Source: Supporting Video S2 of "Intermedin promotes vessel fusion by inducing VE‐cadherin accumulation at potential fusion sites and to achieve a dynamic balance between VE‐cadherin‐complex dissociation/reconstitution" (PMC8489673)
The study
The authors ask how intermedin (IMD), a calcitonin-family peptide, affects the joining of blood vessels. Part of the work examines how the endothelial adhesion protein VE-cadherin (VEC) is handled inside cultured human umbilical vein endothelial cells (HUVECs), and whether the small GTPases Rab4 and Rab11 are involved.

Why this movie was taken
To observe VEC and a Rab protein together in living cells rather than in fixed snapshots. HUVECs were co-transfected with lentiviruses expressing mCherry-VEC (red) and an eGFP-tagged wild-type Rab (green); overlap appears yellow. From the order in the text, this should be Rab11 without added IMD; the file's own caption does not state the Rab or treatment, so this is inferred. Single panel, inverted confocal microscope, one image every 15 s; each image is repeated over several movie frames. A white arrow with the label "start at 0'0"" marks one small spot in the first frame. No scale bar is visible in the frames supplied.

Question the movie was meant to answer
How do the red and green signals relate to each other in space, and what do the labelled spots do over time?

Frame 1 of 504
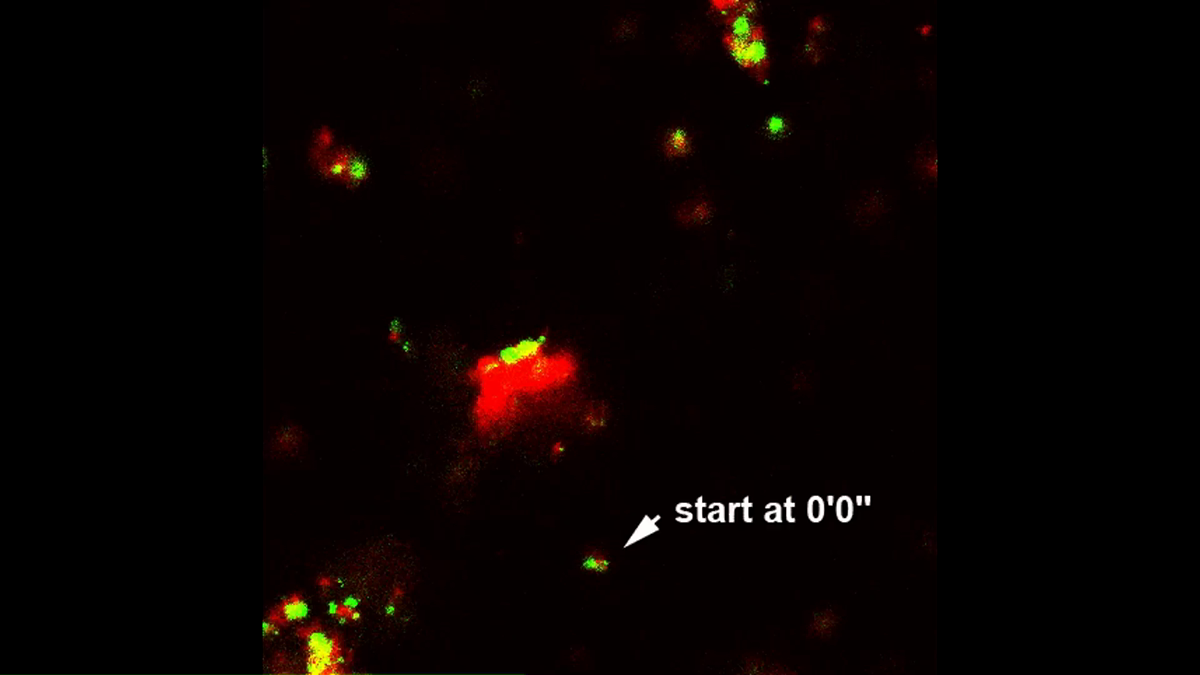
VE-cadherin (VEC) holds endothelial cells together by binding its counterpart on the neighbouring cell, but the junction pool is not fixed. From other work, cells continually internalise VEC into endosomes, then send it to lysosomes for degradation or back to the surface. Rab GTPases mark and help run these routes: Rab4 is linked to fast return from early endosomes, Rab11 to slower return through recycling endosomes, often near the nucleus. The Rab here is probably Rab11, without added IMD, so the movie asks whether VEC travels in Rab-bearing carriers under baseline conditions.

At the start, these HUVECs hold much of their visible mCherry-VEC in clusters and scattered puncta, with no continuous junction line in this plane. The largest VEC accumulation carries Rab only along one edge, suggesting a Rab domain or adjoining endosomes on a bigger store, whose identity (endosomal, biosynthetic or overexpression aggregate) is unclear. Other clusters mix the two proteins, while some puncta carry mainly one, so the pools overlap only partly. The arrowed compartment contains both, partly side by side, as expected of endosomal subdomains or two touching vesicles; movement between channel exposures could also offset them. Only joint movement over time can suggest shared transport; direction and fate remain unknown.

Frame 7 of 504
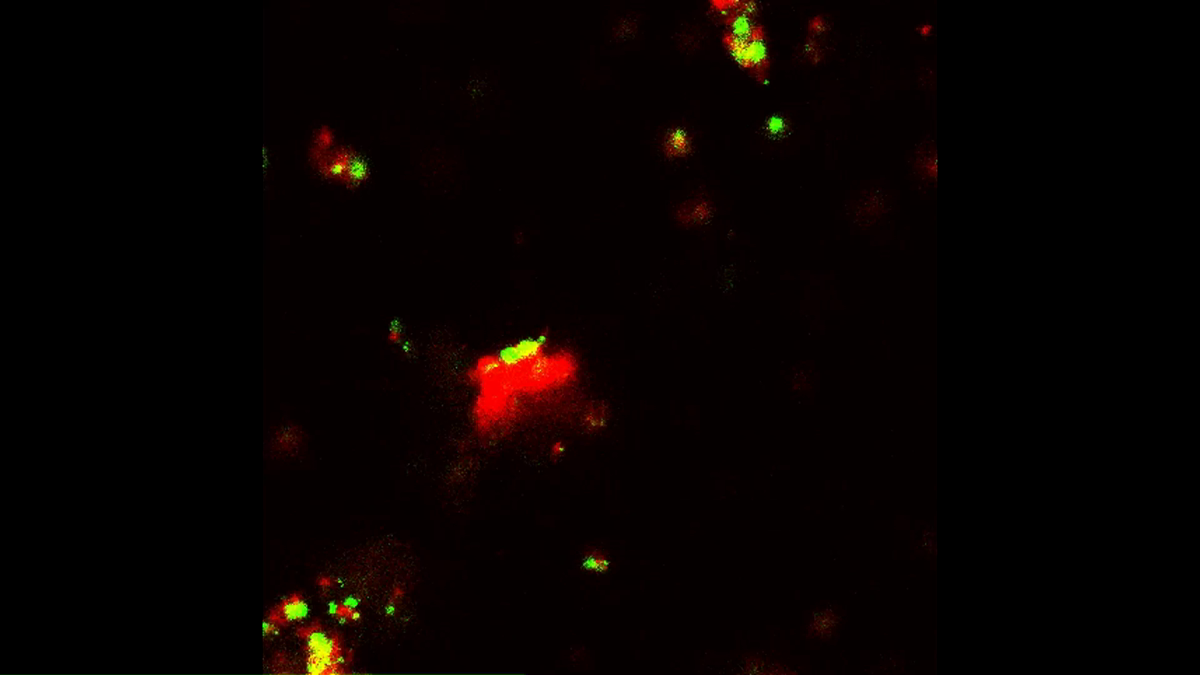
The VEC- and Rab-bearing compartments show no change here, and that says nothing yet about whether they are mobile or anchored. Every punctum, including the paired VEC–Rab compartment singled out at the start, keeps its place and shape down to the same fine speckle, so this is almost certainly the same 15-second exposure repeated, with only the annotation removed. The stillness therefore cannot be read as tethering of endosomes or as absence of recycling. The partial overlap of the two proteins likewise remains a single observation, and whether they stay together as a carrier moves has to wait for the next true time point.

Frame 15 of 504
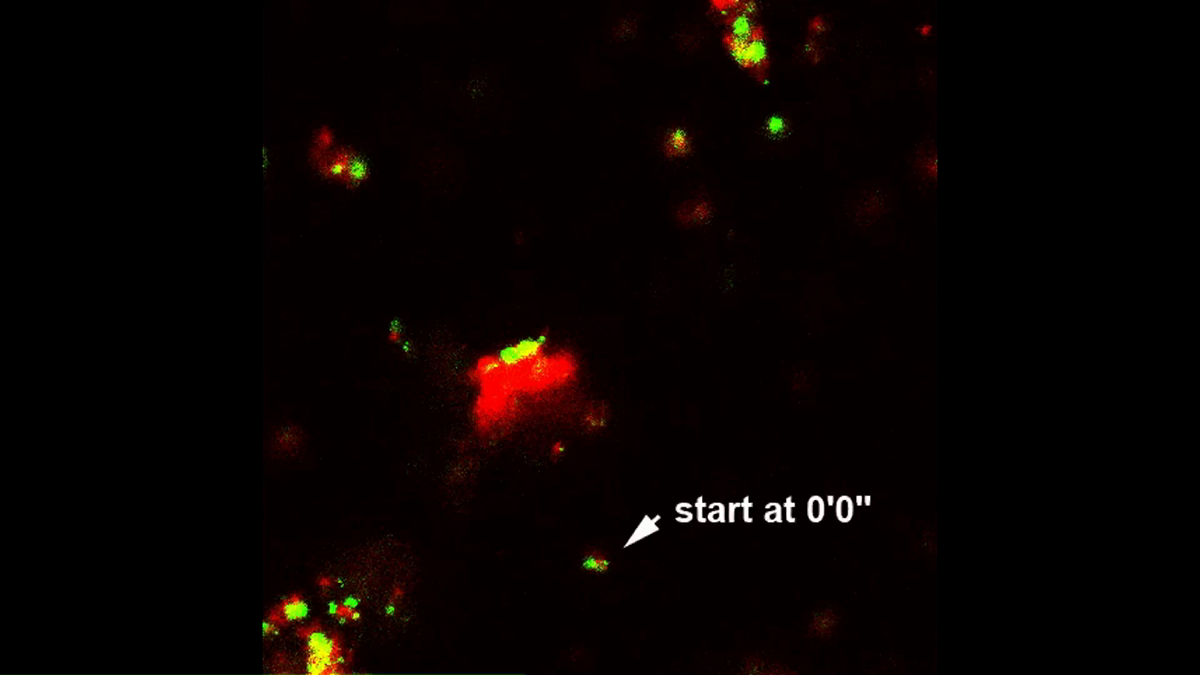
The VEC- and Rab-bearing compartments are still at time zero: every punctum keeps the same position, shape and fine speckle, and the returning "start at 0'0"" label marks the same exposure. The cells have therefore given no new evidence about transport, tethering or recycling.

The marked compartment, carrying VEC and Rab side by side, lies apart from the crowded clusters, so it should be easier to follow without confusing it with a neighbour. Sampling will still limit what its path can show. In other cells, motors move endosomes along microtubules at roughly a micrometre per second in short bursts, so a carrier could run, pause or reverse within the 15 s between true images. A small net shift would not rule out fast transport, and a large one could make its identity uncertain.

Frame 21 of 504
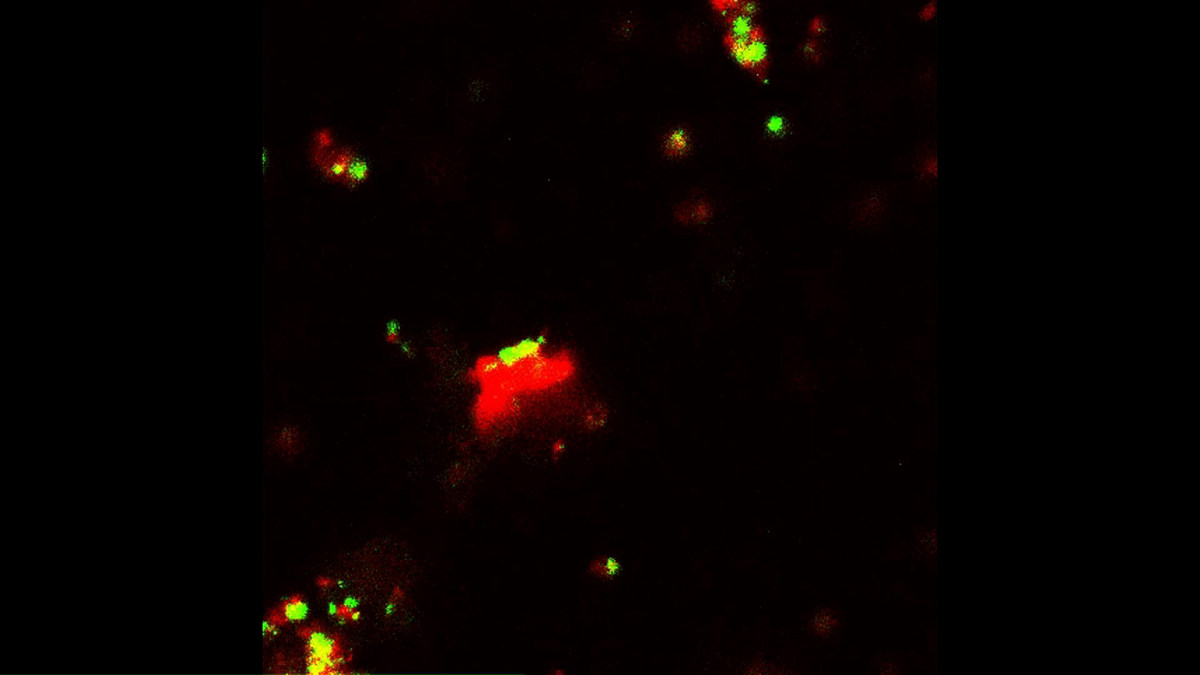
The marked compartment rearranges while VEC and Rab stay together in this first new time point, 15 s on. Rab shifts from one flank to the other, a little under a compartment's width, and now forms a compact patch with some VEC overlap, while a dimmer VEC portion remains close to its earlier place; the centre of the VEC signal moves the same way but only about half as far. A tumbling endosome with a Rab-rich domain could do this, as could a Rab vesicle moving around or over a VEC vesicle. Motion between channel exposures could also shift the offset. Joint movement is therefore not yet established.

Most neighbours, including the VEC store with its Rab edge, hold their arrangement, so stage drift cannot explain the change. The compact Rab-only punctum is just as isolated as the marked compartment yet does not move, so mobility differs between compartments and freedom from crowding alone does not decide it; attachment to the cytoskeleton may. One step cannot separate motor pulling from diffusion.

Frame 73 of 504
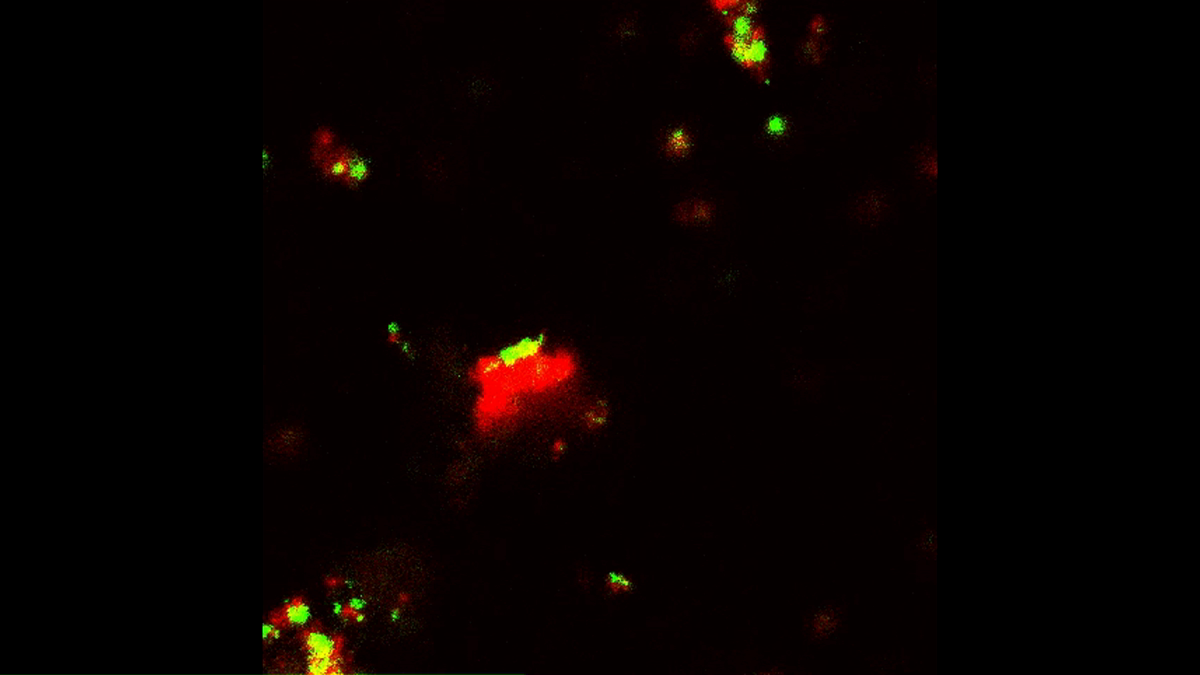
The marked compartment now gives real support for VEC and Rab moving as a unit. Over 2 min the two shift together through eight successive time points: slightly away from the large VEC store, then back toward it, mostly in one step of nearly a width, then away again, ending about 0.7 of a compartment's width from where they began and slightly farther from the store. Two unrelated vesicles would be unlikely to share these reversals, so one endosome with separate domains, or two tethered vesicles, fits better than chance contact. Rab swings from side to side but stays mostly on the half of the compartment facing the store, which suggests a domain or partner that rocks rather than one free to roam all round. The back-and-forth path could come from opposing motors or from diffusion; it shows no delivery to the surface. From about 1 min a faint VEC spot without visible Rab comes and goes, ending within about one and a half widths of the compartment; it first appeared farther away, so it did not bud from it in view.

The large VEC store and its Rab edge stay put, as does the isolated Rab-only punctum, while several small puncta in the lower crowded cluster shift slightly together.

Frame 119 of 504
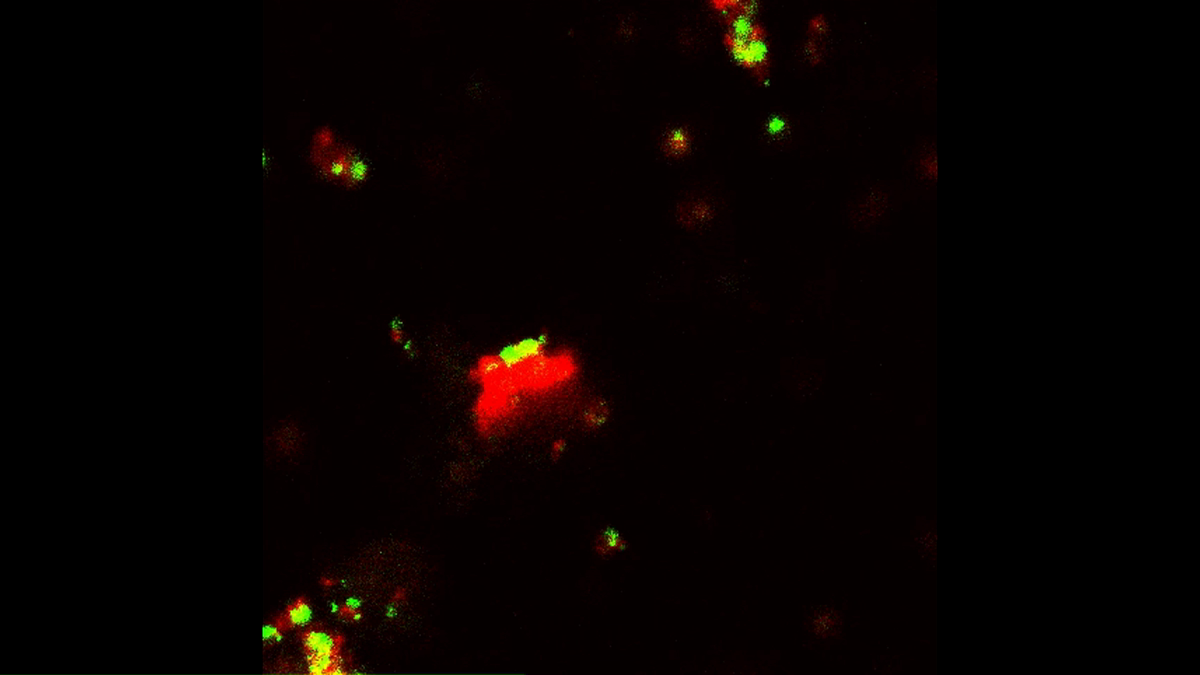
The marked compartment now makes net progress, carrying VEC and Rab together a little over one and a half of its own widths toward the large VEC store over 1 min 45 s. About half of that advance falls in a single 15 s step; it then swings to one side and back across its path, makes a second inward step about a minute later, and slips partly back without reaching the store. Two short advances between wandering phases could be intermittent motor pulling, though random steps of this size would look similar.

Rab sits on the side flank during the first large step, with VEC nearer the store, and reaches the store-facing side only toward the end. Neither protein leaves the other, strengthening the case for one endosome with domains or a tethered pair.

A faint VEC spot beside it, with no visible Rab, first moves away from the store by more than two carrier widths and then comes part of the way back. Late in the interval a second such spot appears on the other side of the carrier at the same time point, so at least two small VEC compartments move here without detectable Rab; their origin is unresolved.

The store and its Rab edge stay fixed, and small neighbouring puncta only jiggle. Nothing shows fusion, surface delivery or recycling.

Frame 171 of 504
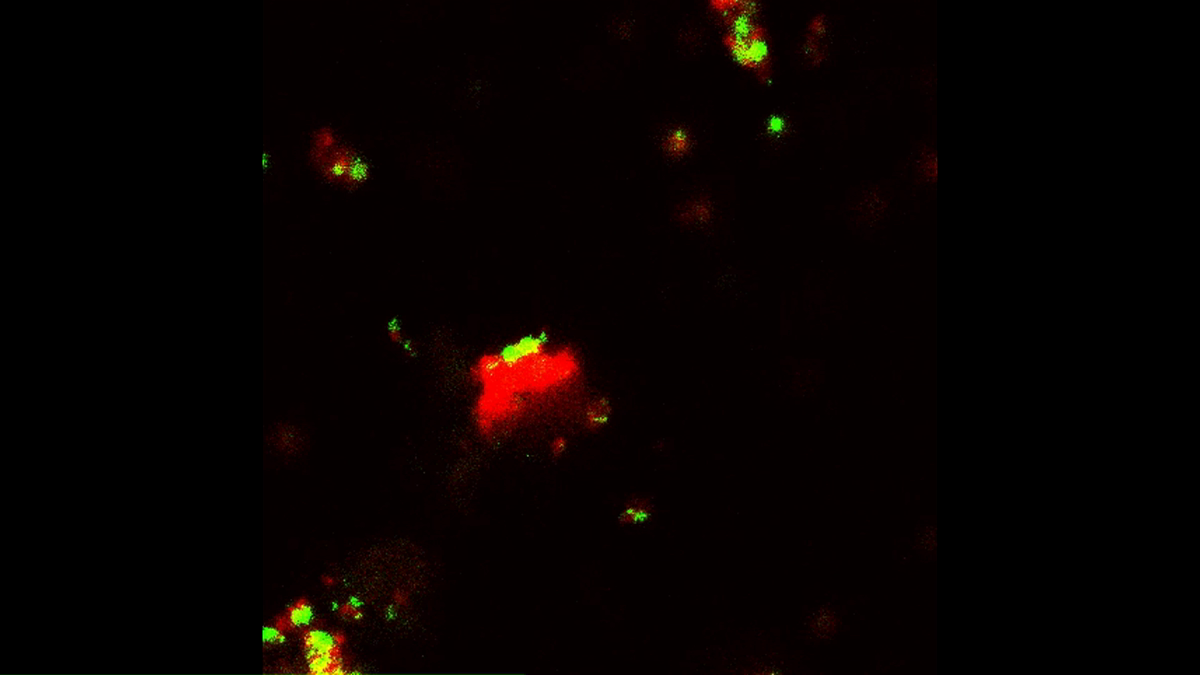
The marked compartment keeps VEC and Rab together through another 2 min of stop-and-go movement. It first lingers, slipping slightly away from the large VEC store, then shifts sideways by about its own width over two time points, turns inward by almost a width in one step, pauses, moves inward again and stops. It ends about one and a half widths from its start but only about half a width nearer the store. Changing direction after pauses could reflect brief pulls by opposing motors or switches between tracks; random wandering cannot be excluded.

Rab lies on the store-facing side for most of this interval, including the sideways shift, and crosses to the opposite side of VEC only at the end. It therefore marks no fixed front; tumbling or a shifting Rab domain is likelier. Their continued pairing further supports a shared carrier.

A faint VEC spot without visible Rab appears intermittently at positions progressively nearer the store, covering about two carrier widths in one 15 s step. If it is one vesicle, some VEC travels without detectable Rab, and faster than the marked carrier. The store and its Rab edge stay fixed, and no fusion or delivery is visible.

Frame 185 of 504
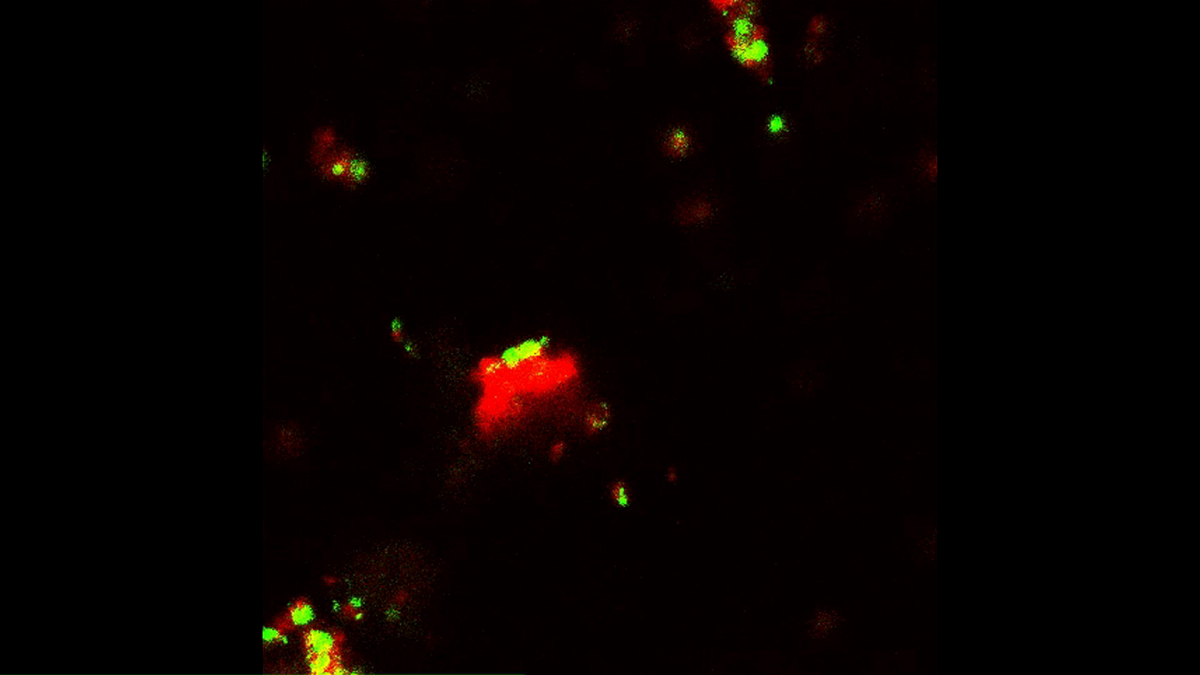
The marked compartment pauses and then moves toward the large VEC store, still carrying VEC and Rab together. In the first step, probably 15 s, it barely changes position but becomes more compact, with Rab gathering on one side. In the next it advances by roughly its own length, with VEC on the side facing the store and Rab trailing. A pause followed by a directed step fits intermittent motor pulling, perhaps after reorientation on its track, although a chance jump remains possible. Rab trailing VEC again argues against a fixed Rab-rich front and fits a tumbling carrier or shifting domain.

A faint VEC spot without visible Rab, lost in the intervening time point, now lies farther from the store. If it is the same vesicle, it has reversed, so its apparent approach noted earlier was not sustained; its gaps leave its identity uncertain. The store and its Rab edge hold their place, and the marked carrier remains clearly separate, so no cargo transfer is shown.

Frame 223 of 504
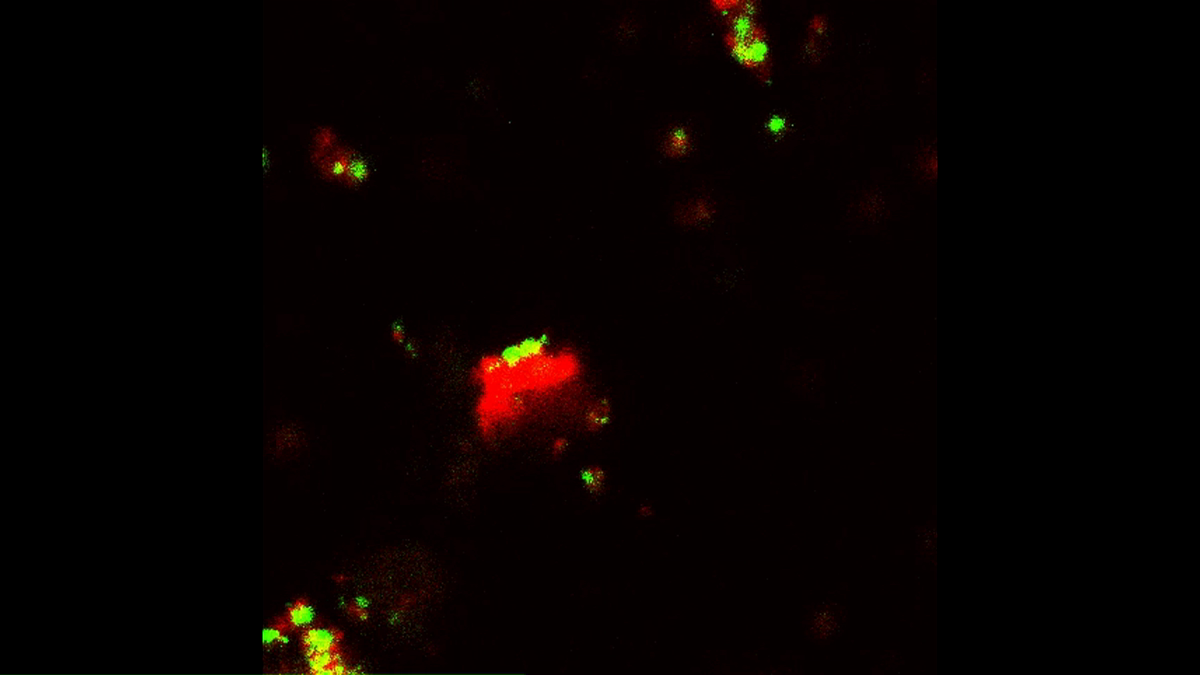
The marked compartment moves in depth as well as sideways, and VEC and Rab make the excursion together. As it approaches the large VEC store, both signals blur over two time points and recover over the next two, about a minute in all; at the lowest point Rab peaks at about a fifth of its earlier brightness while VEC spreads into a dim haze. The store and neighbouring puncta stay sharp, so this carrier alone probably left the focal plane and returned. That shared excursion strengthens the case for one endosome or a tethered pair.

It then turns and travels alongside the store in smaller steps, ending about one and a half widths from where it began, still separate. Rab keeps to the same flank of VEC through the later time points, which becomes the forward side as the carrier turns sideways, so the heading changes more readily than the arrangement of the two proteins. The changes of direction could be track switching, but random wandering remains possible.

A faint VEC spot without visible Rab reappears after several absent time points, then lies about two carrier widths away in the next. If it is one vesicle, it moves quickly and its gaps may also reflect focus. Fusion and surface delivery remain unseen.

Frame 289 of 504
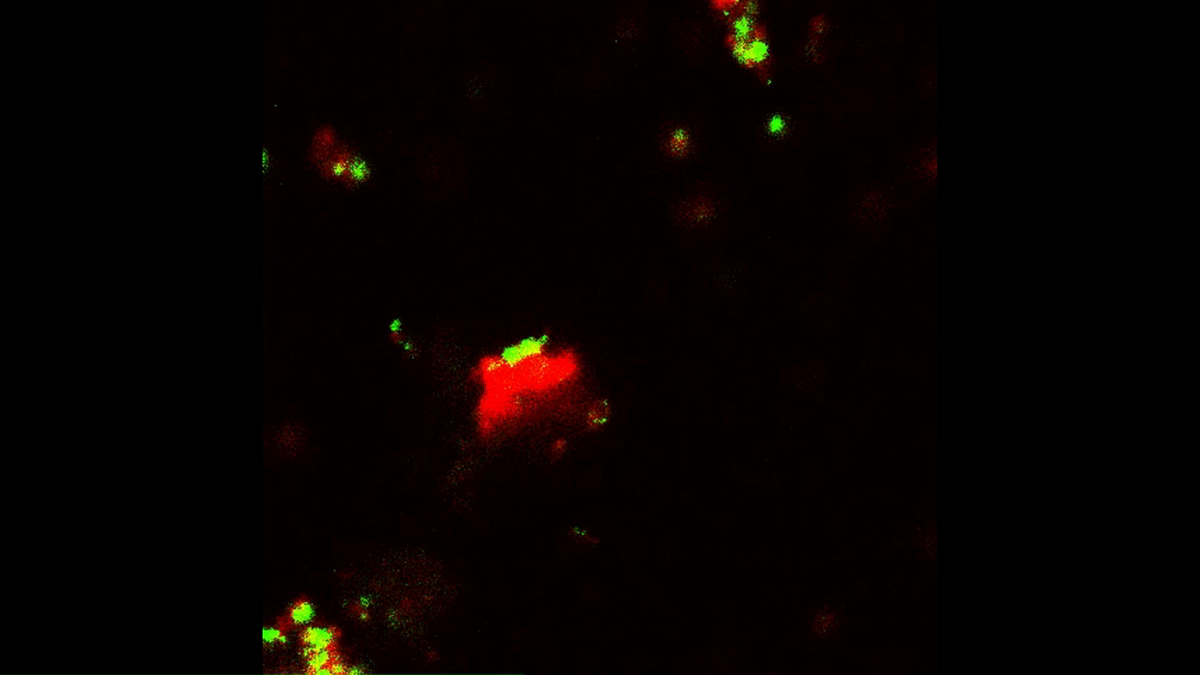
The marked carrier reverses course and takes VEC and Rab together away from the large VEC store, ending a little over two of its own widths away after 2 min 30 s. It first lingers beside the store for about 30 s, then moves outward in six time points running, about half a width each, before shifting sideways and stopping. This is its steadiest travel so far, over about 90 s, and fits motor-driven transport, although a random path with steps of this size can occasionally produce such a series. Its earlier approach was evidently not a committed delivery to the store. Rab leaves the flank it had kept and lies on the outward side partway through the run, then returns toward the store-facing side, again consistent with tumbling or a shifting domain.

The carrier dims once briefly during the run and recovers. At the end both signals dim together into a thin streak without the carrier moving farther, while neighbours stay bright, so it is probably leaving focus; fusion or cargo loss is not shown.

The faint VEC spot without visible Rab fades away after passing near where the carrier later arrives, perhaps on a shared track. No contact is visible. The store and its Rab edge remain fixed.

